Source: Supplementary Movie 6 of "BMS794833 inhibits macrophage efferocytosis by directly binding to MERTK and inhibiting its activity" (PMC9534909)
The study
The authors study a small-molecule kinase inhibitor and the receptor tyrosine kinase MERTK. They set up live-imaging assays in which macrophages made from human monocyte lines (THP-1 and U-937) are given either dying Jurkat cells (efferocytosis) or bacterial particles (phagocytosis).

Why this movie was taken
It belongs to the description of the phagocytosis assay. The supplement lists it as pHrodo-particles alone: pHrodo Red S. aureus Bioparticles with no macrophages added and no inhibitor mentioned; the assay uses 20 μg per well of a 96-well plate. The dye is colourless at neutral pH and fluoresces red in acidic surroundings (about pH 5–6). The paper's time-lapse images are merged bright-field and fluorescence views from an Operetta CLS imager. The movie is a single panel with no printed clock or scale bar; the methods give one image per hour for 24 h. The pixel scale is not known.

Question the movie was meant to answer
What happens to the red signal over time when the particles are in the well without macrophages?

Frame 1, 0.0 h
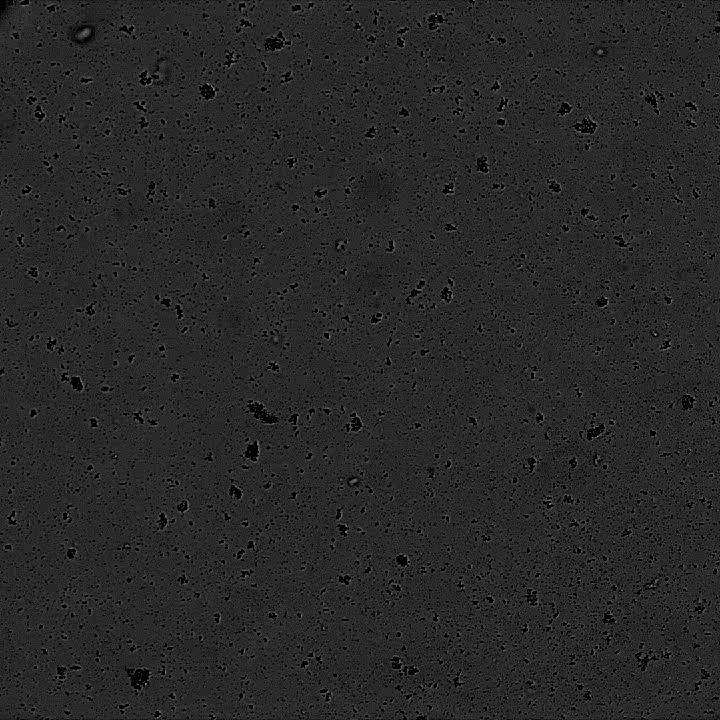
The S. aureus Bioparticles here are killed, non-dividing bacteria carrying pHrodo, a dye that stays nearly dark at neutral pH and brightens when protonated. In the full assay a macrophage would bind a particle, wrap it in membrane and seal it into a phagosome. From other work, V-type proton pumps and fusion with lysosomes then acidify that compartment to about pH 5, so the dye reports arrival in an acidic compartment rather than mere contact. This well lacks the cells that do all of this. It therefore asks whether the particles can brighten on their own, through acid drift of the medium, dye that is not fully dark, or clumping, any of which would create false phagocytosis signal.

At the start the particles lie scattered across the well floor, mostly as single specks or small groups, with some larger, grape-like aggregates. S. aureus cells characteristically cluster this way, though clumping during resuspension of the particles probably contributes too. No macrophage-sized cell bodies with nuclei or spread edges are present. The particles show up only by bright-field contrast, and no pHrodo signal is visible even in the densest clumps, as expected if the surrounding medium is near neutral and nothing has enclosed them.

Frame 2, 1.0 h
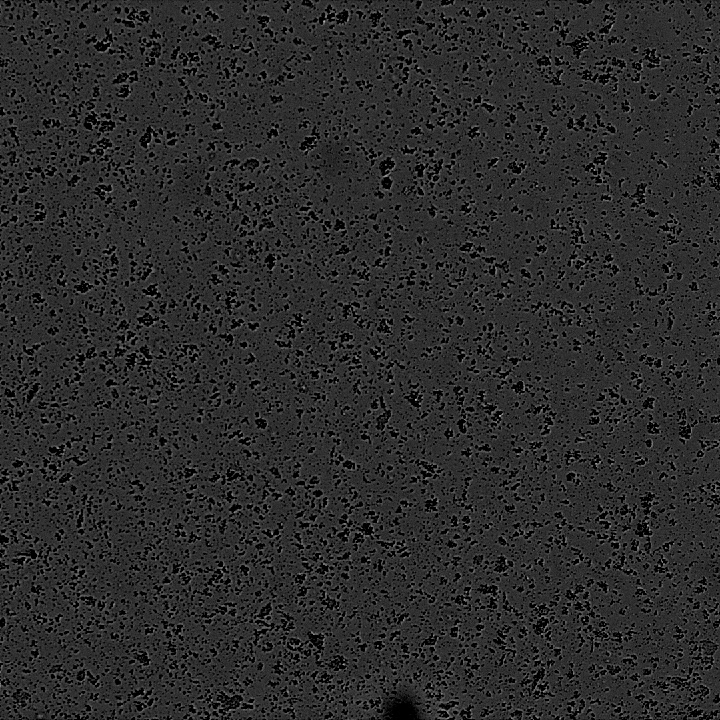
The killed bacteria are raining out of suspension onto the well floor: within an hour the share of floor they cover doubles, from about 10% to 20%, with more small clusters among the single particles. They cannot divide, so settling is the likeliest source of the increase. A roughly 1 µm bacterium should sink only a few hundred micrometres per hour, and aggregates sink faster, so a few millimetres of medium would take many hours to clear. The first frame therefore probably showed only an early-settled fraction, not the full dose.

The large aggregates seen earlier cannot be matched to the present ones. The imaged field probably jumped, because a dark out-of-focus mark enters it here, and macrophages in the paper's companion wells jump by about two cell diameters over the same hour. No single jump brings the aggregates back into register, however, so loosely resting particles were probably also moved, most simply by fluid disturbed early in the experiment. New clusters may have formed by contact on the floor or arrived already clumped.

pHrodo stays dark despite the crowding, so neither settling nor clumping has detectably switched on the dye, and the medium has probably not become strongly acidic.

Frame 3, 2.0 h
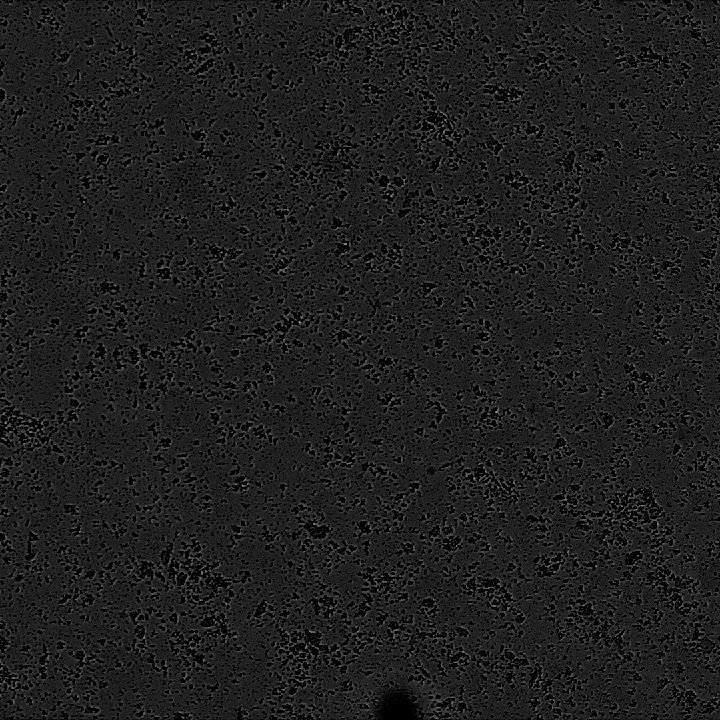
The bacteria are now gathering into wider, looser rafts, in which many small clusters lie side by side with thin gaps between them, leaving sparser floor elsewhere. With no living cells to pull them together, the likely causes are continued settling of particles and aggregates, weak currents that sweep loosely resting particles into one another, and sticking between cell walls on contact. Killed S. aureus keeps surface proteins and wall polymers that can promote such adhesion, and any serum proteins in the medium could bridge cells. Hourly images cannot show which dominates. Most individual clusters again cannot be matched between frames, so the layer is probably still mobile rather than firmly attached.

pHrodo remains undetectable even inside the densest rafts. Close packing alone therefore does not create a visibly acidic niche, probably because protons and buffer exchange freely through these open clusters, unlike in a sealed phagosome. The uniformly darker bright-field background carries no information about pH.

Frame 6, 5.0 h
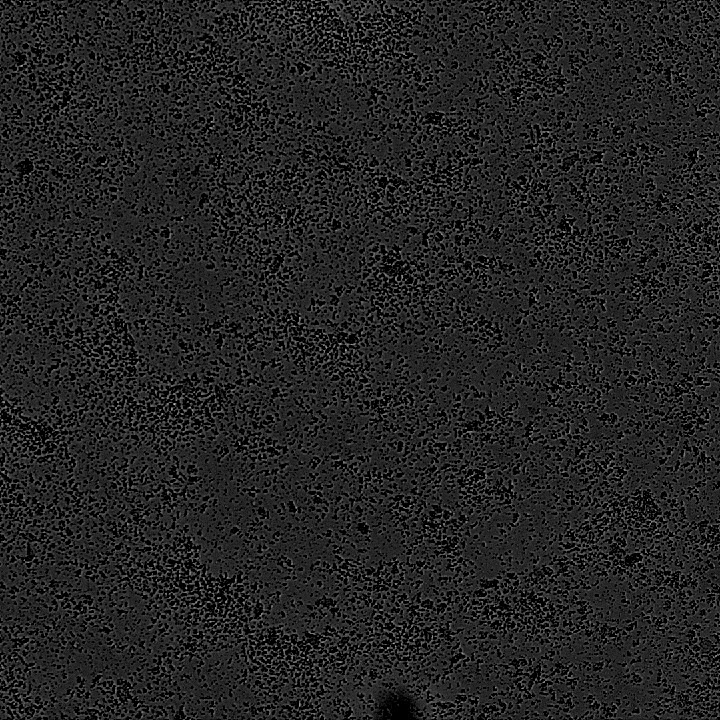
The bacteria are still accumulating, and the rafts have become lasting features of the layer. Between 2 and 5 h the floor fills with many more small particles and clusters, and the broad rafts become denser, close-set meshes separated by sparser lanes. Most of the visible filling comes early in this interval, with later hours mainly accentuating the patches, as expected if the suspension is running down.

Several rafts keep their approximate places from hour to hour, so my earlier picture of a generally mobile layer needs narrowing: single particles and small clusters still rearrange, but crowded patches hold position. Contact adhesion and crowding probably trap new arrivals there, while weak convection may set the pattern.

pHrodo stays undetectable even in these dense meshes. In other work, macrophages often acidify engulfed particles within an hour or two, so five dark hours support the dye needing an acidic compartment, not time or crowding.

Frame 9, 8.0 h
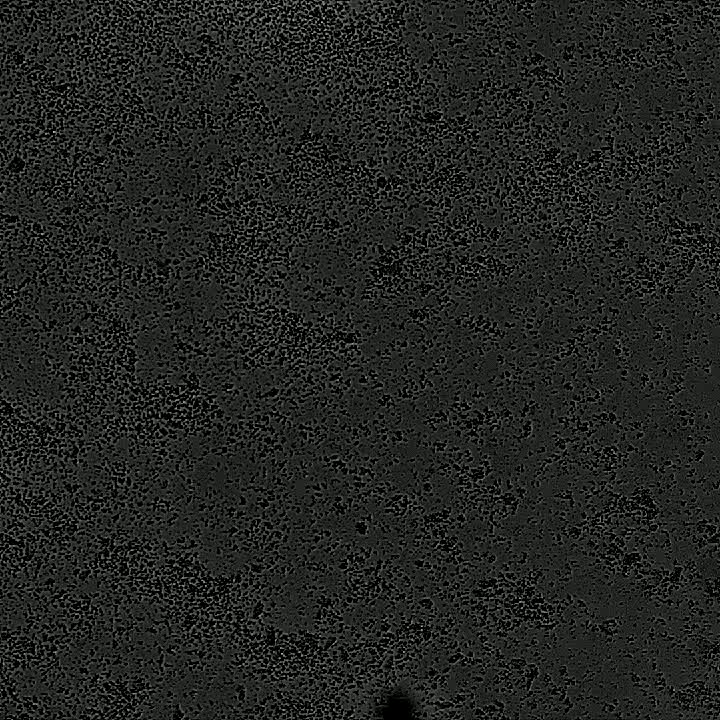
The killed bacteria are now redistributing more than accumulating: the share of floor they cover stays near one third from 5 to 8 h, but its distribution becomes uneven. Rafts on one side of the field spread and merge into a fine, nearly continuous mesh, raising coverage there from about 34% to 36%, while the opposite side falls from about 32% to 28% and still carries many fine particles between its clusters. The shift builds gradually from hour to hour. Settling alone can add particles but cannot thin an area, so some bacteria have probably been carried sideways, most likely by weak convection in the medium, and caught where they meet sticky neighbours. A slight focus change could hide some of the smallest particles and exaggerate the thinning.

A few large aggregates stay close to their earlier places, so a shift of the whole field does not explain the change. They are probably too heavy or too well attached to drift with the smaller clusters.

pHrodo remains undetectable in even the most crowded mesh; the faint change in background tone is uniform and not confined to particles. Eight hours without macrophages have therefore produced no visible acid signal, despite continued contact and rearrangement.

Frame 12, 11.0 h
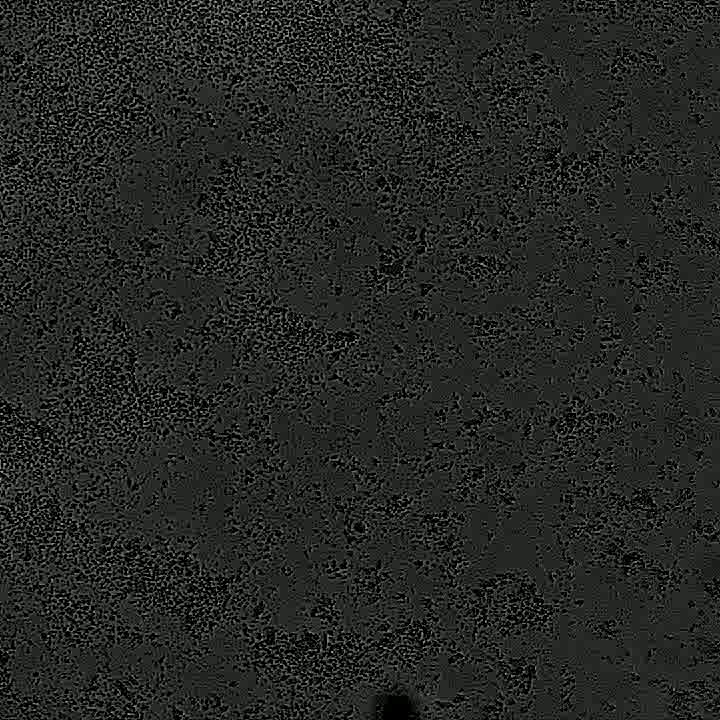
The killed bacteria continue to separate into crowded mesh and sparser floor, with no sign of a new process starting. The main rafts hold their places from hour to hour, while the gaps around them widen gradually. One such gap opens within the crowded side itself, between two dense patches. This weakens my earlier emphasis on transport across the field: local gathering, in which loose particles jostle into neighbours and stick, probably contributes alongside weak convection. Video compression smooths faint particles in the sparse areas, so the clearing is probably exaggerated.

The dense patches show little further filling, consistent with most of the suspension having already settled. A few large aggregates remain recognisable, but others become hard to trace, perhaps having rolled away or loosened.

pHrodo stays undetectable in both mesh and isolated clusters, and the brief change in background tone near 10 h affects the whole field and reverses, so it is not dye activation. After eleven hours, the medium has probably not drifted into the dye's acidic range.

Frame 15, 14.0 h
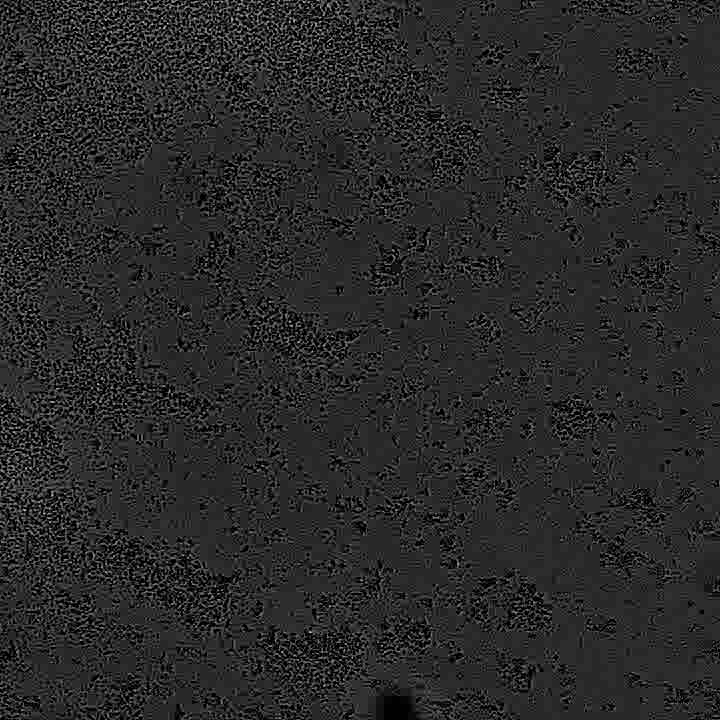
The layer of killed bacteria is rearranging rather than gaining material: the largest meshes, several rafts and the main clusters on the sparse side keep their places, and the dense mesh covers its floor as fully as before. The sparse side seems to clear into separate islands, but compression now blanks nearly half of its picture, up from about a sixth at 11 h, so how far the floor between the islands has emptied cannot be judged here.

One raft beside the widening gap on the crowded side does thin from 12 to 14 h, losing about a quarter of its covered area since 11 h, while the nearby mesh, compressed in the same way, hardly changes. That qualifies my earlier view that crowded patches trap what they catch: contact adhesion is probably weak enough for some particles to be released, although compression could account for part of the loss.

pHrodo remains undetectable in islands, mesh and open floor. Nothing here is metabolising, so no lactic acid is being made, and the medium's buffer probably holds pH near neutral. The control therefore argues against spontaneous brightening of the particles, but cannot itself test whether living macrophages would acidify the medium around particles they have not engulfed.

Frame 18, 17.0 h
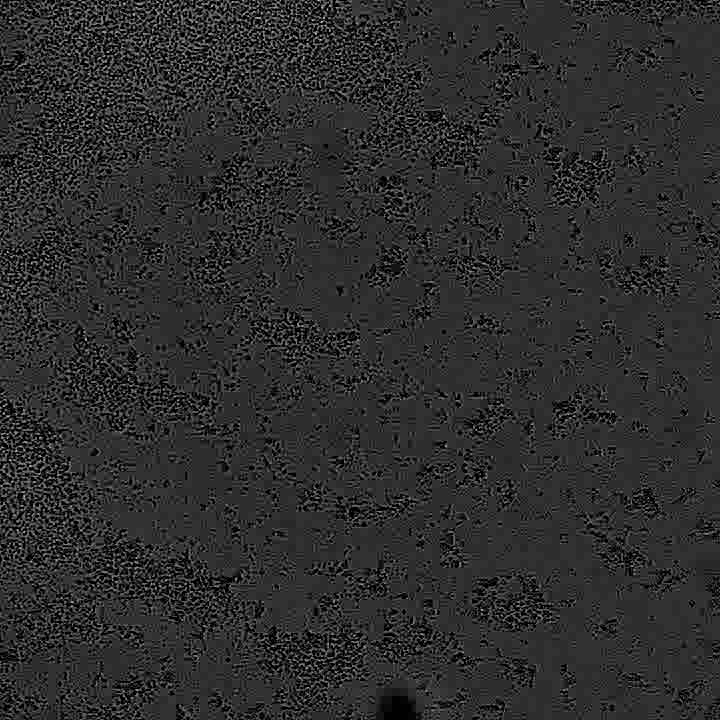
The layer of killed bacteria has largely settled into a stable arrangement. The large mesh, the rafts bordering the gap on the crowded side and the main islands on the sparser side all keep their places from 14 to 17 h. Fine particles between them appear and fade from hour to hour without a consistent direction, much of which is probably compression. Contact adhesion now seems to hold most clustered particles against whatever weak currents remain, and little suspended material is probably left to settle.

The raft that thinned by 14 h does not refill, and shows no clear further loss through 16 h; a small drop at 17 h comes with more blanking of the picture. Its loosening was therefore probably a limited event rather than the start of a general release.

pHrodo remains undetectable in mesh, islands and open floor. Prolonged contact between particles in a stable, crowded layer therefore still gives no visible acid signal.

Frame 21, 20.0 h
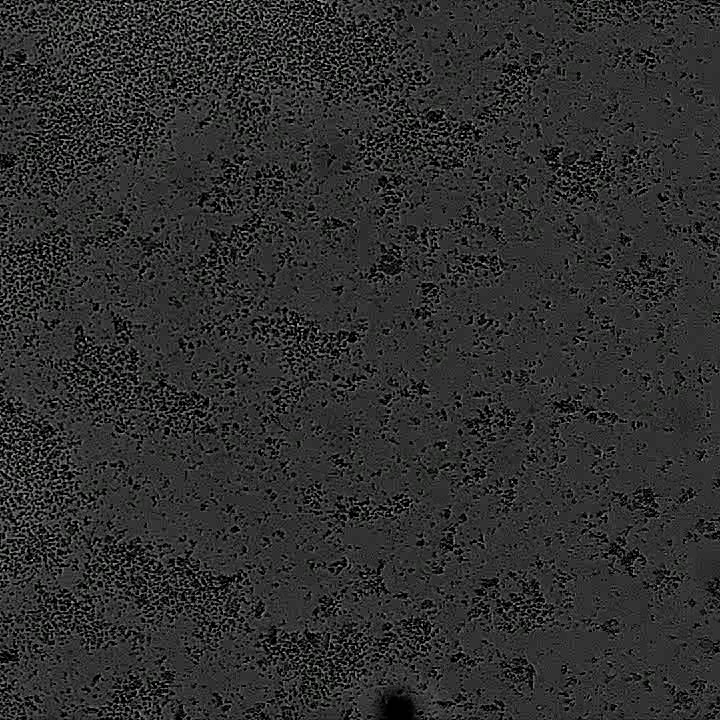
The layer of killed bacteria stays essentially in place from 17 to 20 h. The same rafts, islands and main mesh persist, which fits contact adhesion holding most clusters now that little is left to settle. Many single particles and tiny clusters become visible across the open floor in one step at 18 h, then partly fade again. A sudden return everywhere at once is better explained by less video compression than by new settling, so many of the bacteria that seemed to vanish were there all along.

The sharper 18 h frame also shows that much of the clearing was real. Compared with the equally sharp 8 h frame, bacteria cover about a quarter less of the floor overall (33% down to 25%) and about 40% less of the sparse side, and the raft beside the gap has broken into smaller clusters. The main mesh covers its area no less fully. Because coverage falls overall instead of moving to the crowded side, particles probably packed more tightly or on top of one another, or were carried out of the field; the movie cannot separate these.

pHrodo remains undetectable in single particles and dense mesh alike. Twenty hours without macrophages have thus given no visible acid signal, although weak fluorescence below the display threshold cannot be excluded.

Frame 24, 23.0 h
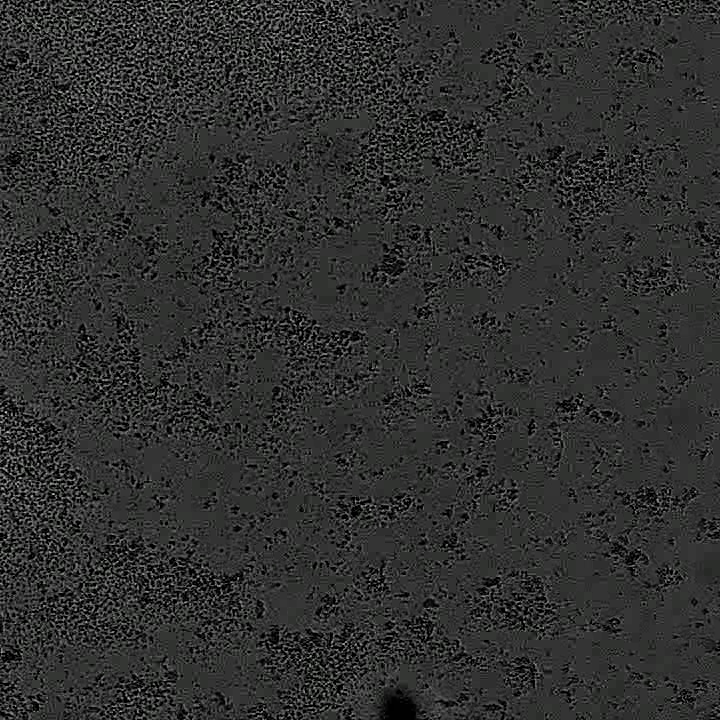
The layer of killed bacteria stays essentially unchanged from 20 to 23 h: the main mesh, the bordering rafts and most islands hold their places more closely from hour to hour than at any earlier time. Contact between neighbours, and probably sticking to the floor, therefore resists whatever weak currents remain. Some raft edges look looser and the finest particles fade between them, but compression is smoothing the same areas, so this is not good evidence of release.

pHrodo remains undetectable in single particles, islands and mesh. Over 23 hours the particles settled, touched, clustered and sat packed together, and none of these steps visibly switched on the dye. A bright signal in wells with macrophages is therefore unlikely to come from particle ageing or clumping alone, and fits delivery into an acidified phagosome. This well alone cannot show that the dye works, but in the paper's companion wells THP-1 and U-937 macrophages given pHrodo particles begin to glow within an hour. Particles still lying on the floor between those macrophages look dark even late, which argues against the medium as a whole turning acid enough to light them.

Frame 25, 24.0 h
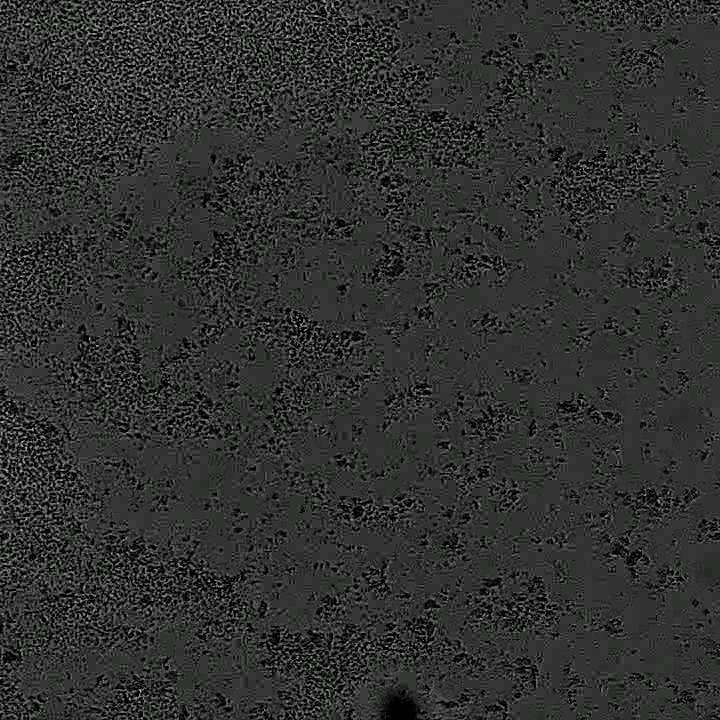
The layer of killed bacteria does not visibly change in the last hour: the main mesh, the rafts bordering its gaps and the scattered islands keep their places. Small differences along the gap edges fall where compression has smoothed the picture, so they are not evidence of particles moving or letting go. The particles have probably reached a mechanical resting state, settled and held by contact with neighbours and the floor.

pHrodo is still undetectable in single particles and dense mesh at 24 h. Spontaneous brightening is therefore too weak to see across the assay's full length. Strong signal in wells with macrophages would need something those cells supply, most plausibly an acidified phagosome: in other work, blocking the V-type proton pump with bafilomycin abolished the pHrodo signal of macrophages given bacterial particles (PMC5012892).

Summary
PHrodo on killed S. aureus stays nearly dark at neutral pH and brightens when protonated. Macrophages would normally supply the acid by sealing bacteria into phagosomes and pumping protons in. This well has no macrophages, so only physical processes act on the particles. At 0 h the bacteria lie scattered as single specks, small groups and a few larger aggregates, covering about a tenth of the floor. By 5 h they cover about a third, most plausibly by settling, since they cannot divide, and they have gathered into loose rafts. The layer then becomes uneven: a dense mesh persists on one side while the rest thins. Compression exaggerates this from about 10 to 17 h, but between two equally sharp frames, at 8 and 18 h, coverage falls from about 33% to 25% overall and by about 40% on the sparse side. Weak convection and sticking between cell walls are likely causes, with particles packing together or leaving the field. Clusters hold their places more and more firmly, and by 24 h the layer is near mechanical rest. pHrodo is undetectable throughout, so settling, contact, crowding and a day in the medium do not visibly switch it on.

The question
Without macrophages, pHrodo shows no visible signal at any time from 0 to 24 h. The sparse particles at 0 h, the dense rafts at 5 and 11 h, and the stable mesh and islands at 20 and 24 h are all dark. The movie answers the question clearly for visible signal in this field. It answers only partly for weak signal, which the display range or compression could hide, and for other wells. Alone it does not show that the dye works, but companion wells do: with THP-1 or U-937 macrophages, signal appears by 1 h and builds over the day in and around the cells. Particles on the floor between those macrophages look dark even late, so strong acidification of the medium as a whole is unlikely. Acid confined to the surface of the cells is not excluded; wells with uptake or proton pumping blocked would test that. In other work, unengulfed pHrodo S. aureus particles gave no signal, and blocking the V-type proton pump abolished signal from E. coli particles (PMC5012892).

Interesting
Particle delivery is slow: the floor fills over about five hours. Early pHrodo kinetics with macrophages could therefore partly reflect particle arrival rather than uptake rate. I am fairly sure of the filling, less sure how far it would limit uptake. In the companion wells signal keeps rising long after filling stops here, so arrival alone cannot set the whole time course. Briefly centrifuging plates after adding particles, then comparing signal onset, would test its effect on the first hours.

The bacteria become patchy, with dense mesh and sparse floor both clear in the sharp 18 h frame. Neighbouring macrophages could then meet very different doses. The patchiness is well supported; its cause is a guess. Imaging every minute with tracer beads would test convection, while sonicated or protease-treated particles, or serum-free medium, would test adhesion.

Dense mesh and large aggregates stay dark, suggesting that packing traps no acid, probably because buffer exchanges freely between dead cells. I am moderately sure, since dim signal could be missed. Adding graded acidic buffers would show whether clustered and single particles brighten at the same pH. Adding clumped or dispersed particles to macrophages would test whether aggregate size alters uptake.

